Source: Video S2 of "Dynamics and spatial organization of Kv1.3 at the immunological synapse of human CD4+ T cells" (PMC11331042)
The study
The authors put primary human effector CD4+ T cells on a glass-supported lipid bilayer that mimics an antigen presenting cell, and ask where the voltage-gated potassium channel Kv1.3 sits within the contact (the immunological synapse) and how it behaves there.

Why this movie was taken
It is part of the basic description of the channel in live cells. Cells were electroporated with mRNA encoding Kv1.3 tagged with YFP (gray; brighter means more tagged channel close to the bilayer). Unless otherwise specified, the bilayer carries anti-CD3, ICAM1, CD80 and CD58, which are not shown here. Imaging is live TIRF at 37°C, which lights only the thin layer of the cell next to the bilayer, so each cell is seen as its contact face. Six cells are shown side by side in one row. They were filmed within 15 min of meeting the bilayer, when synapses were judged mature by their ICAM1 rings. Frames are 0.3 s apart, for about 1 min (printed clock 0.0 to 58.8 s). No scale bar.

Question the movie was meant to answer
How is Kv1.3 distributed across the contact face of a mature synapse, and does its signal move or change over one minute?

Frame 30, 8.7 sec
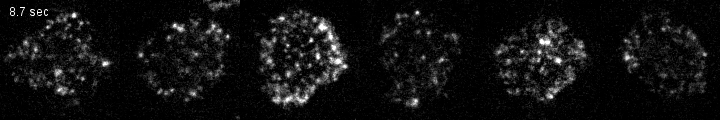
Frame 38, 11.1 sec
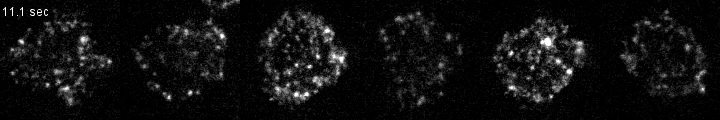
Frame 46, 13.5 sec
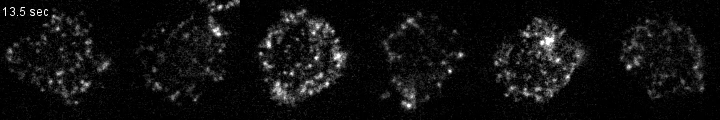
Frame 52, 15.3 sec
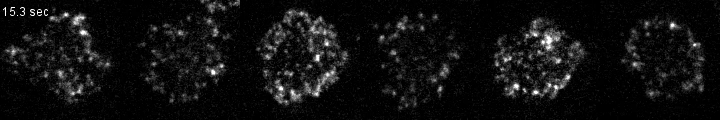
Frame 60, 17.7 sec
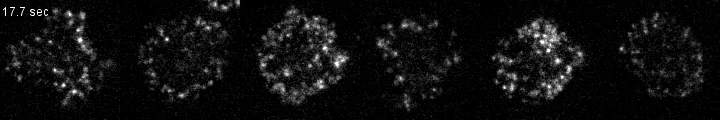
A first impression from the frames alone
A stable Kv1.3 doublet swells, then breaks into several puncta, one just below it. Seen: two adjacent spots hold their sites from 0.0 s. From about 9.9 s one member grows into a large patch, largest around 11-13.5 s. Signal then extends below it (13.5-15.3 s), a compact punctum stands just below by 16.8-17.7 s, and by 18.3-20 s the area is a loose group. The growth runs against bleaching, and the breakup falls as this cell's interior begins to dim relative to its rim. My notes called this packing changes; the order (growth, extension, separate punctum) also fits channel delivery followed by fission, for example a recycling or endosomal compartment touching the membrane and fragmenting. Inference: this could be a site where the inner pool is handled rather than a passive cluster. Alternatives are local membrane settling and lifting, or unresolved puncta changing brightness independently.

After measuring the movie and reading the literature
Potassium channel patch swells, spreads, then fades
In one of six filmed T cells, a fixed bright spot of the potassium channel Kv1.3 gained extra channel signal over about three seconds, loosened into several smaller spots while the local signal stayed level for several seconds, and then faded; the cause is untested.

What would settle the cause cannot be tested here: this movie has no membrane dye, compartment marker, surface-only tag or IRM. What follows is one event in one of six cells.

At a mature T cell synapse Kv1.3 forms a restless outer ring with a few nearly immobile spots inside. The paper treats the inner ones as slow clusters, perhaps endocytic pits or vesicles. In the fifth cell one of them changes. Two fixed spots are steady for about 10 s. From frame 34 the right one grows for about 3 s and its local signal nearly doubles, while the left spot and a control spot do not rise. The peak is clipped. The first reader's order holds: growth, a bridge downward, a compact punctum at frames 56-60, then a loose group. Local signal stays level from frames 38-43 to 56-62 as the core falls and its surroundings rise, then it fades.

How unusual is it? It is the largest interior rise in its cell after frame 20. But rises of 5-8 SD occur in all six cells, so size alone is ordinary. Of the 24 top rises, this is the only one on a strong pre-existing spot. Fold growth and brightness-normalised rise do not single it out either.

What it means is open. A compartment arriving near the membrane and loosening is my first choice, at about 40%, because the gain is focal and the signal stays in the layer while it spreads. Against this, the surroundings dimmed modestly during growth, enough to supply up to a third of the gain, and the widening only returns the patch to its earlier spread. A faint spot also approached just beforehand, and weak peaks sat at the lower site before the punctum formed. Gathering and dispersal of unresolved puncta is nearly as likely, at 35%; local membrane movement is less so. Fission is not shown.

One weaker look-alike exists, in cell 3. The three other movies opened are fixed or too slow.

All six figures and the supplements were checked; none reports the event, and Fig 2C's projection hides it. The nearest paper I opened, PMC5964120, shows LAT flares where VAMP7 vesicles touch the synapse. What is left as new is a similar-looking single event for Kv1.3, not found in print in my searches. A two-colour movie with Rab11 or VAMP7 and a membrane dye would decide it.

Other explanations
(a) Unresolved mobile puncta gathering at the static spot and leaving again: about 35%. FOR: the annulus loss just described, which could supply up to about a third of the gain; a faint spot moving (71,33) to (75,36) in frames 28-37, just before that flank brightens 70 -> 143. AGAINST: the remaining two thirds or so has no visible local source, although fast blurred channels from farther away are not excluded.
(b) Local membrane settling, then lifting: about 18%. FOR: the upper-left lobe brightens on its own at frames 46-66, so this part of the contact is restless; interior rises of 5-8 SD occur in all six cells. AGAINST: the left member does not rise, and the signal stays level while spreading. Interior Kv1.3 changes in S3/S4 do not track IRM (r = -0.07, -0.01), but the edge positive control was only -0.28 and -0.08, so this is weak.
(c) Display, focus or codec artefact: about 5%. Clipping would understate the rise; a focus shift would change all spots.

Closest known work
Nearest: PMC5964120 (opened). VAMP7 vesicles touching the T cell synapse give LAT 'flares', are trapped for seconds, and fuse and split. Same: focal, seconds-long brightening at the synapse with later loss. Differs: LAT, with a vesicle marker, in Jurkat cells. Left as new: only a similar-looking single event for Kv1.3 at a static interior spot, with no marker.
PMC11331042 (opened): same movie; static central clusters, subsynaptic pool, internalisation; no single-event growth or breakup.
PMC13222920 (opened, passages): Kv1.3 palmitoylation and removal at the synapse centre; the passages returned describe no such event.
PMC6763463 (opened, passages): TIRF of TCR zeta vesicle fusion, 80% with Rab11a; different cargo, pre-bleached membrane.
PMC4217495 (opened, passages): persistent receptor exocytosis in neurons; cargo stays clustered at the site. Different cell, pH-sensitive tag.
PMC9963302 and PMC5301257 (search abstracts only): TCR clathrin ectocytosis/endocytosis; Kv1.3 endocytosis.

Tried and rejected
Results against a special event: fold growth of persistent spots (target 1.2-1.46x; many others above 2x); rise normalised to cell mean (target not in top 14); SD-scaled rise in six cells (others 5.1-8.2 SD). My earlier claim that the surrounding annuli do not fall was based on; the block averages in a check show a modest fall, so it is withdrawn. My earlier use of the widening as evidence of slow spread is withdrawn, since it only returns to the starting value. Of six candidate events viewed, only cell 3 resembles the target. Single fast vesicle fusion disfavoured by the 3 s rise. Whole-cell focus change rejected by the control and left spots.

